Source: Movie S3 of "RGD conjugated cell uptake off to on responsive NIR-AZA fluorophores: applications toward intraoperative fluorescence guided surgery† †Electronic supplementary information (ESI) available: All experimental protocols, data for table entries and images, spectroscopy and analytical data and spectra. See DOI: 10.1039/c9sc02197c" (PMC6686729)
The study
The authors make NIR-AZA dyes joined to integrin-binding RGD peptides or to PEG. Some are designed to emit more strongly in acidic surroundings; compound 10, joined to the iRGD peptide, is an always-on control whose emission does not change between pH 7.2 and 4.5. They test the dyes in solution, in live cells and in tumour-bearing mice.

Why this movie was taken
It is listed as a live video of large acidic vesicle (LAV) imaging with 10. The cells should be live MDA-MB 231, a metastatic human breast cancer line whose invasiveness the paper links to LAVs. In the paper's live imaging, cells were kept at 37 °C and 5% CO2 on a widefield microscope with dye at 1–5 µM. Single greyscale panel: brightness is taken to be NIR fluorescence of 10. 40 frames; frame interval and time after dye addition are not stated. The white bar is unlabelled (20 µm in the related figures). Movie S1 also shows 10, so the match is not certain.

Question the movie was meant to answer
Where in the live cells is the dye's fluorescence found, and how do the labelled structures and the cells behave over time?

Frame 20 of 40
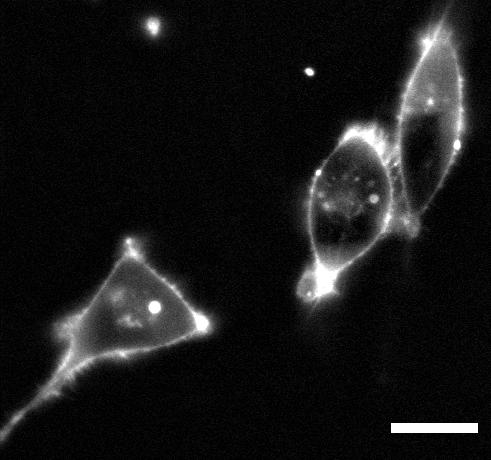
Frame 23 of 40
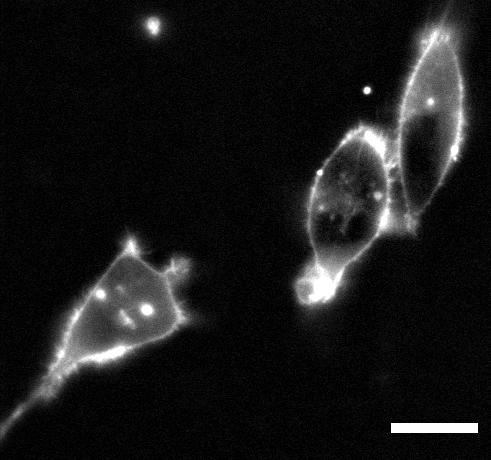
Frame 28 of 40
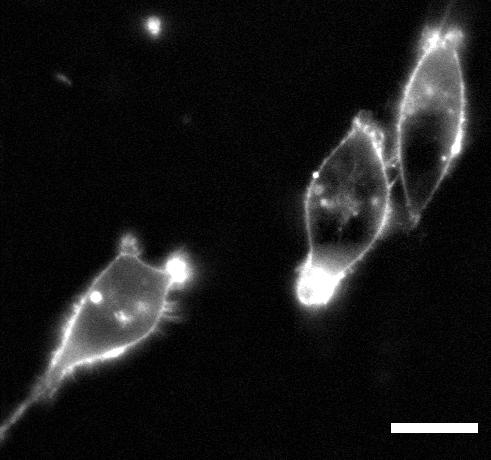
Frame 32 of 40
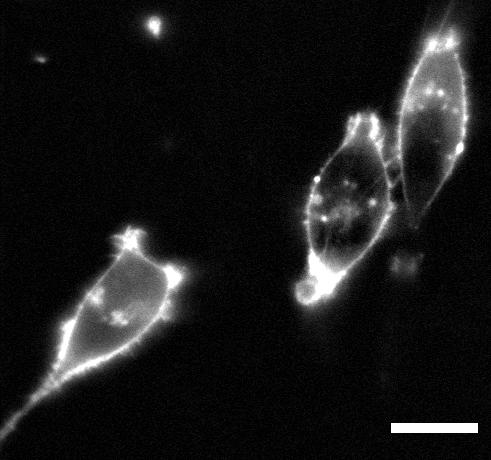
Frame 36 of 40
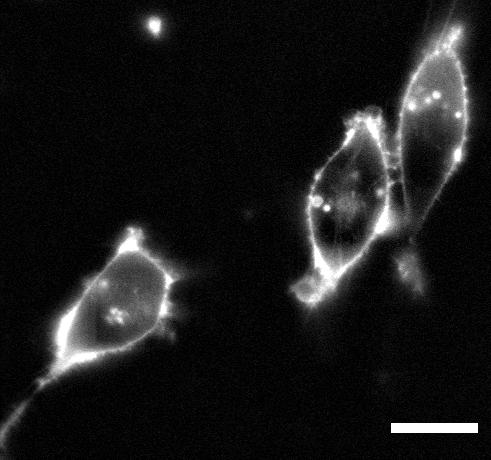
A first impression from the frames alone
A bright membrane store seems to move from site to site around the cell edge. In the frames: the leading-corner knob is bright at 18-22. A slab on one rear flank builds from about frame 20 and is strongest near 24-26. A front knob peaks at 27-29 as the slab thins. The opposite rear shoulder then thickens (31-36), and finally the whole rear base is bright as front ruffles re-form. Inference: these sites may trade a limited pool of folded membrane or of cortical activity, with one site growing as another spends its store. The notes describe each ruffle but not this sequence.

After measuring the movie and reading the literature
Bright ruffles take turns around a cell's edge
In one dye-stained breast cancer cell, bright patches at the edge fade in one place as others appear elsewhere, but the measurements do not show that the sites share a fixed store of membrane.

The tests that would show a travelling membrane store could not be run: paired membrane and actin markers, volumetric unclipped imaging, more cells, perturbation. The test that could be run, whether sites compensate one another, came out against the claim over the reader's own frames 18-40.

The sequence itself is in the pixels, once, in one cell. A spread leading corner is bright at frames 14-20 and gone by 23. The lower rear flank brightens from 18-19 and peaks at 25. A front knob appears at 22-23 and peaks at 29 as the flank thins. The rear shoulder rises from 33, the base from 36, and front ruffles re-form at 37-40. Front ruffles also come and go in frames 1-8.

Three of four hand-overs look reciprocal. In the fourth, the base stays bright while both front ruffles grow, so nothing is spent. Over frames 18-40 the site sum varies no less than in shuffled series (variance ratio 1.29, shuffled median 0.89), and it doubles after frame 36. Edge sectors that were not hand-picked show no significant compensation in those frames, with a test that recovers a simulated shared pool.

Some measurements favour trading. The sum is flat in frames 7-35, but that window was chosen afterwards and the threshold follows an interior that brightens 1.7-fold in it; a fixed threshold gives 1.06. Raw light at the sites divided by debris is steadier than chance in every window, but includes interior light; edge sectors scaled the same way do not repeat it significantly. Corner and flank changes are opposite, and flank changes lead knob changes by about three frames (r 0.65, best of several lags). After frame 30 the brightness shifts rearward along the flank, which could be real movement. No band was seen crossing from corner to flank. The one other cell measured gives a similar but non-significant pattern (p 0.19).

Dye accumulates, bright edges are clipped, and thickness and focus change, so brightness is not membrane amount.

The likeliest account, inferred and untested, is ordinary ruffling and retraction, with membrane folded or standing tall where this cell slackens or protrudes. The paper was not found to describe the sequence: Figs 5, 6, S5 and S6 and the supplement text were checked. The four other movies opened cannot test it. The nearest opened paper, on competing lamellipodia, already covers one site growing as another shrinks; tension coupling, front-rear waves in this line and surface stores are also published. Only an uncontrolled single example is left.

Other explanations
1. Conserved membrane store handed between sites (about 8%). For: 3 of 4 hand-overs look reciprocal; near-flat site sum in frames 7-35; low VR for raw light/debris; rearward shift on the flank after 30. Against: the sum doubles after 36, base and front are bright together, the result depends on threshold, window and site choice, and no band crosses from corner to slab.
2. Competition through tension or limited Rac/Rho, with no membrane handed on (about 12%). For: known in other cells; the knob site falls from 78 to 7 as the corner rises to 69 in frames 4-16. Against: shoulder, base and lower front rise together (r 0.69-0.94); 1 cell; no perturbation.
3. Focus, thickness, dye accumulation and clipping as the whole cause (about 5%). For: all are measurably present. Against: discrete sites change in opposite directions at once.

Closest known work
Nearest opened: PMC5436877 (by keyword), melanoma cells whose competing lamellipodia oscillate out of phase, modelled by limited Rac and Rho pools. Same: one protrusion grows as another shrinks. Differs: two lamellipodia, repeated cycles, perturbations; no membrane dye. What is left as new here: only one uncontrolled sequence over several edge sites in one cell.
PMC4900667 (opened by keyword): membrane tension lets protrusions compete in neutrophils. Same: coupling between edge sites. Differs: pathway measured, competition simulated, other cell type.
PMC7380942 (opened by keyword): Rac/Rho waves coordinate front and rear in MDA-MB-231. Same cell line. Differs: reads GTPases, not membrane brightness.
PMC4807848 (opened by keyword): excess surface stored in bleb-like protrusions. Same: surface store. Differs: models of rounded cells.
PMC3914813 (opening only, checks, not opened): lamellipodia appear and retract in all directions; protrusions travelling along the perimeter have been observed.
PMC3542801 (not available; title seen in a reference list): compression and dilation of the membrane-cortex layer; unread, a lead only.

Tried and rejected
A first segmentation put the edge band in the blur halo and was discarded. The flat site sum in frames 7-35 looked like conservation, but a fixed threshold, other windows and unselected sites weakened or removed it. Raw site light/debris gave low VR in every window, but includes interior light and hand-picked sites; the unselected edge sectors scaled the same way did not repeat it significantly (p 0.18-0.62). An 8-sector detrended test in 7-35 gave p 0.034 and a 16-sector one 0.084, among many tests; in 18-40 they gave 0.39 and 0.46. The whole-perimeter excess is moderately steady (CV 0.15 in 7-35, 0.20 in 18-40 at 1.3x interior) but rises to 141-179k after 36. Shared focus drift: the lone cell's sharpness drop at 23-35 is not matched in time by the pair.

